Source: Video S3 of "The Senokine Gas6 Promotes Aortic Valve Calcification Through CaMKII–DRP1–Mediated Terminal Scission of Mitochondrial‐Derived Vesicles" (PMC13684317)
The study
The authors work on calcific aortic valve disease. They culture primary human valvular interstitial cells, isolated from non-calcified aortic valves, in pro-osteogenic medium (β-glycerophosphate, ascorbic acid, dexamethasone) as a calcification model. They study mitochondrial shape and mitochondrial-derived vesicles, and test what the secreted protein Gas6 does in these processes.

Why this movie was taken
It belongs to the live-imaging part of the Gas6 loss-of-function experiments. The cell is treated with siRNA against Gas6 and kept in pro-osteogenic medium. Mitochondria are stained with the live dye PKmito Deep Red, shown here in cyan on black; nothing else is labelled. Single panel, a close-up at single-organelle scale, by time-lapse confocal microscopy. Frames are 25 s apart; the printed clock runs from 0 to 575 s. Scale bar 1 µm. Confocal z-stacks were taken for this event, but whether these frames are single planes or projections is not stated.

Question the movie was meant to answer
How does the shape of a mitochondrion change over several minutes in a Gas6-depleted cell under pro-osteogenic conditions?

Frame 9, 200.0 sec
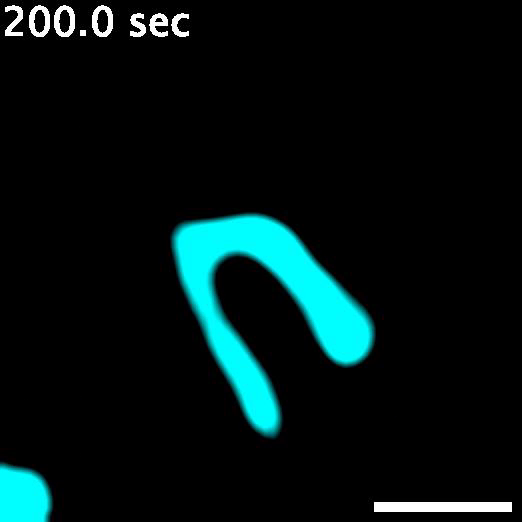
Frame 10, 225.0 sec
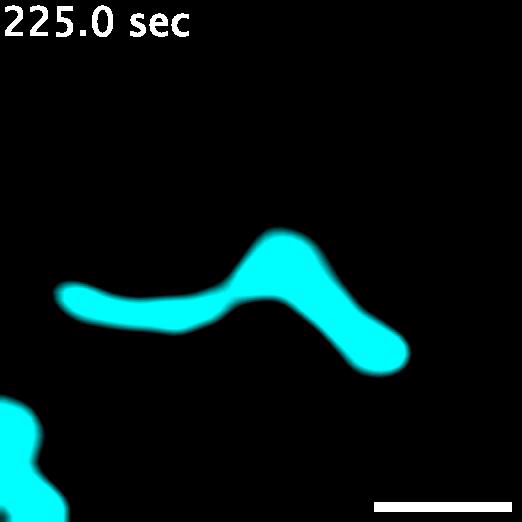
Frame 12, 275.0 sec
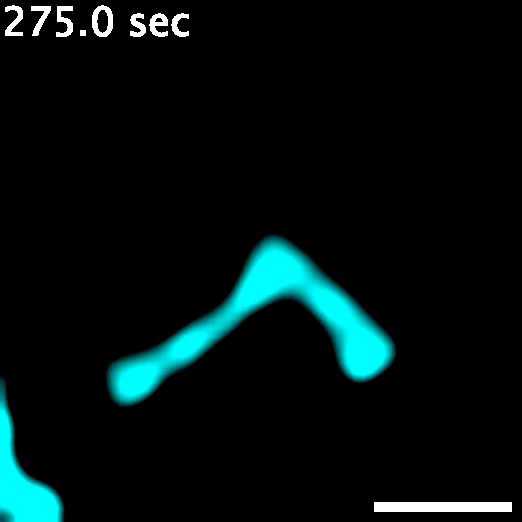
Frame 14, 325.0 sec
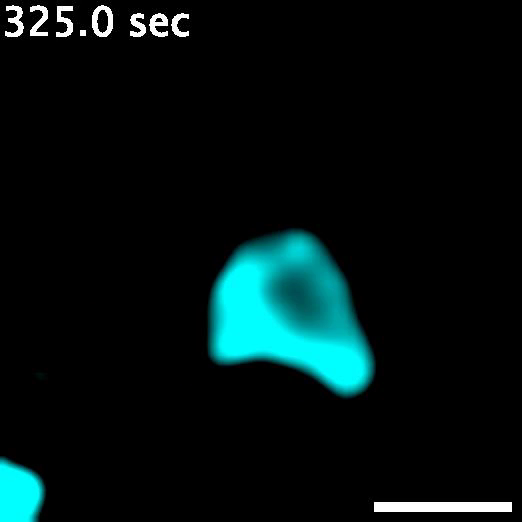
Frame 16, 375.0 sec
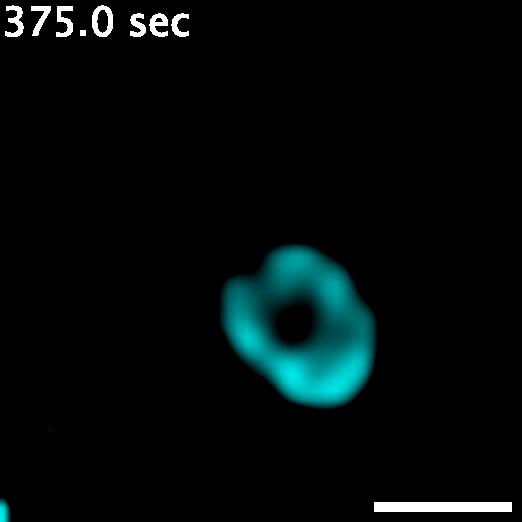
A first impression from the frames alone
A freed tubule collapses into a dim-centred plate or bowl within one 25 s interval, and a hole then opens in it. Seen: an open V at 300 s is a compact body at 325 s. Its centre is dim but stained at 325-350 s and reaches background by 375 s. The dim centre lies mostly over the former bend, not in the gap between the arms. Known: donuts can form by curling and end joining, or by a hole opening in a globular or flattened mitochondrion, and uncoupled mitochondria can form indented discs that look like rings. Inference: a plate or bowl intermediate that perforates fits at least as well as curling. The long arm could also have swung under the bend and joined the broken end between frames, with blur filling a small lumen.

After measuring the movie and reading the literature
Stained-centre body appears before a mitochondrial ring
In the single recorded event said to show a mitochondrion curling and joining its own ends, the bent tube first becomes a compact body with a stained centre and a clear hole appears 50 s later, which fits hole opening but does not exclude a tight loop widening.

The tests that would settle this, raw optical slices and a membrane marker, are not available. One runnable test, simulating end-joined rings, did not exclude end joining. The claim is therefore narrow: in 1 of 1 tubule-to-ring event, a compact body with a stained centre precedes a clear hole.

That much is seen. At 300 s the organelle is an open V, tips 1.47 um apart; at 325 s it is one compact body. Central signal is 140 at 325 s, 41 at 350 s and 2 at 375 s, while outer size changes little. The first reader's spatial argument fails as a discriminator: the dim zone lies on the former bend at 325 s, but the darkest spot at 350 s and the hole at 375 s lie in the former gap, and small shifts reverse either.

Video S4 re-renders the same stacks in three dimensions. Matched by shape order, because its clock does not follow its shapes, it has no through-hole at 325 or 350 s, one at 375 and 400 s, then one to three. This argues against a closed cup as the end state. It is not independent proof of a floor: its threshold is unstated, and the flat frame at 350 s already has a hole at grey 40. The later bridges match the flat movie at 425 and 475 s only.

Simulation cuts both ways. A full-size open ring of the 350 s outline stays darker in the centre (0.01-0.13) than observed (0.23) at 0.18-0.28 um blur, but reaches 0.16-0.24 at 0.33 um; narrower loops using the whole tubule reach the observed values at ordinary blur. Tubule length also roughly equals ring perimeter, as curling predicts. I put a thin or shut centre that opens at about 48%, and a tight loop that widens at about 45%. Fusion, membrane topology, cause and any Gas6 role are untested. None of the 5 other movies opened holds a second tubule-to-ring event, and stained-centre bodies occur with and without Gas6 depletion.

The kind is known. Osteoblast donuts were reported to form by a hole opening in globular mitochondria rather than by bending; uncoupled tubules shrink into dim-centred, mostly unperforated bodies; tip fusion is documented too. What remains is that the paper's single live example, described as curling and self-fusion, does not resolve ends joining. Its Figure 4 images could not be opened; the supplement passages read do not address the point.

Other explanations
1) Curling and end joining into a tight, narrow or tilted loop whose lumen later widens (about 45%). FOR: the V already curls; bright material fills the gap at 325 s as if the long arm swung under; axis length 2.5-2.7 um at 275-300 s against ridge perimeter 2.8-2.9 um, the latter inflated by jitter; narrow full-length loops reproduce the central signal. AGAINST: the outer body is not narrow at 350 s, so it needs strong blur, thick arms or motion in the stack; several windows later.
2) Closed indented spheroid or cup as end state (about 4%). AGAINST: see-through surface holes from main frame 16; a floor below threshold is still possible.
3) Stained centre wholly due to blur or motion, with some other route (about 3%). Both renderings come from the same stacks, so their agreement is not independent.
Potential loss or light damage as driver: untested; dye signal falls, but there is no potential or dark control.

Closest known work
Nearest: PMC11371665 (opened), review by Suh and Lee: many osteoblast donuts appeared to form by a hole opening near the centre of a circular or globular mitochondrion rather than by bending, by lattice SIM live imaging (their Cell Metab 2023 paper, not opened). Same: osteogenic setting, MDV-budding donuts, hole opening. Left as new, if real: a human valve cell, and a folding tubule that turns into the body.
PMC5762872 (opened): after CCCP, tubules, some bent, shrink in minutes into dim-centred bodies without fusion or fission; 1% perforated by volume EM. Differs: uncoupler, no later resolved hole.
PMC12377718 (opened): tip-to-middle and tip fusion making lassos, occasionally donuts; supports end joining.
PMC4247758: search result only, not opened. Liu and Hajnoczky 2011 (self-fusion): known only as cited.

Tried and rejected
Dim-centre position as a test: flips between frames and under 0.1-0.17 um shifts. Round-ring simulation as proof against end joining: too narrow; elliptical full-length rings and 0.33 um blur can match, so my first-pass weight on it was lowered. S4 as independent proof of a floor: same stacks, unstated low threshold, and a hole exists in flat frame 15 at grey 40. Multiple windows as proof of perforation: S4 count fluctuates 2, 2, 3, 1, 2, 1, 2 and 2D agrees at frames 18 and 20 only. Summed intensity as mass: clipped. S4 clock: unreliable. Ridge fits at frames 21, 23, 25: broken rim. A check crashed at frame 21; finished in a check.

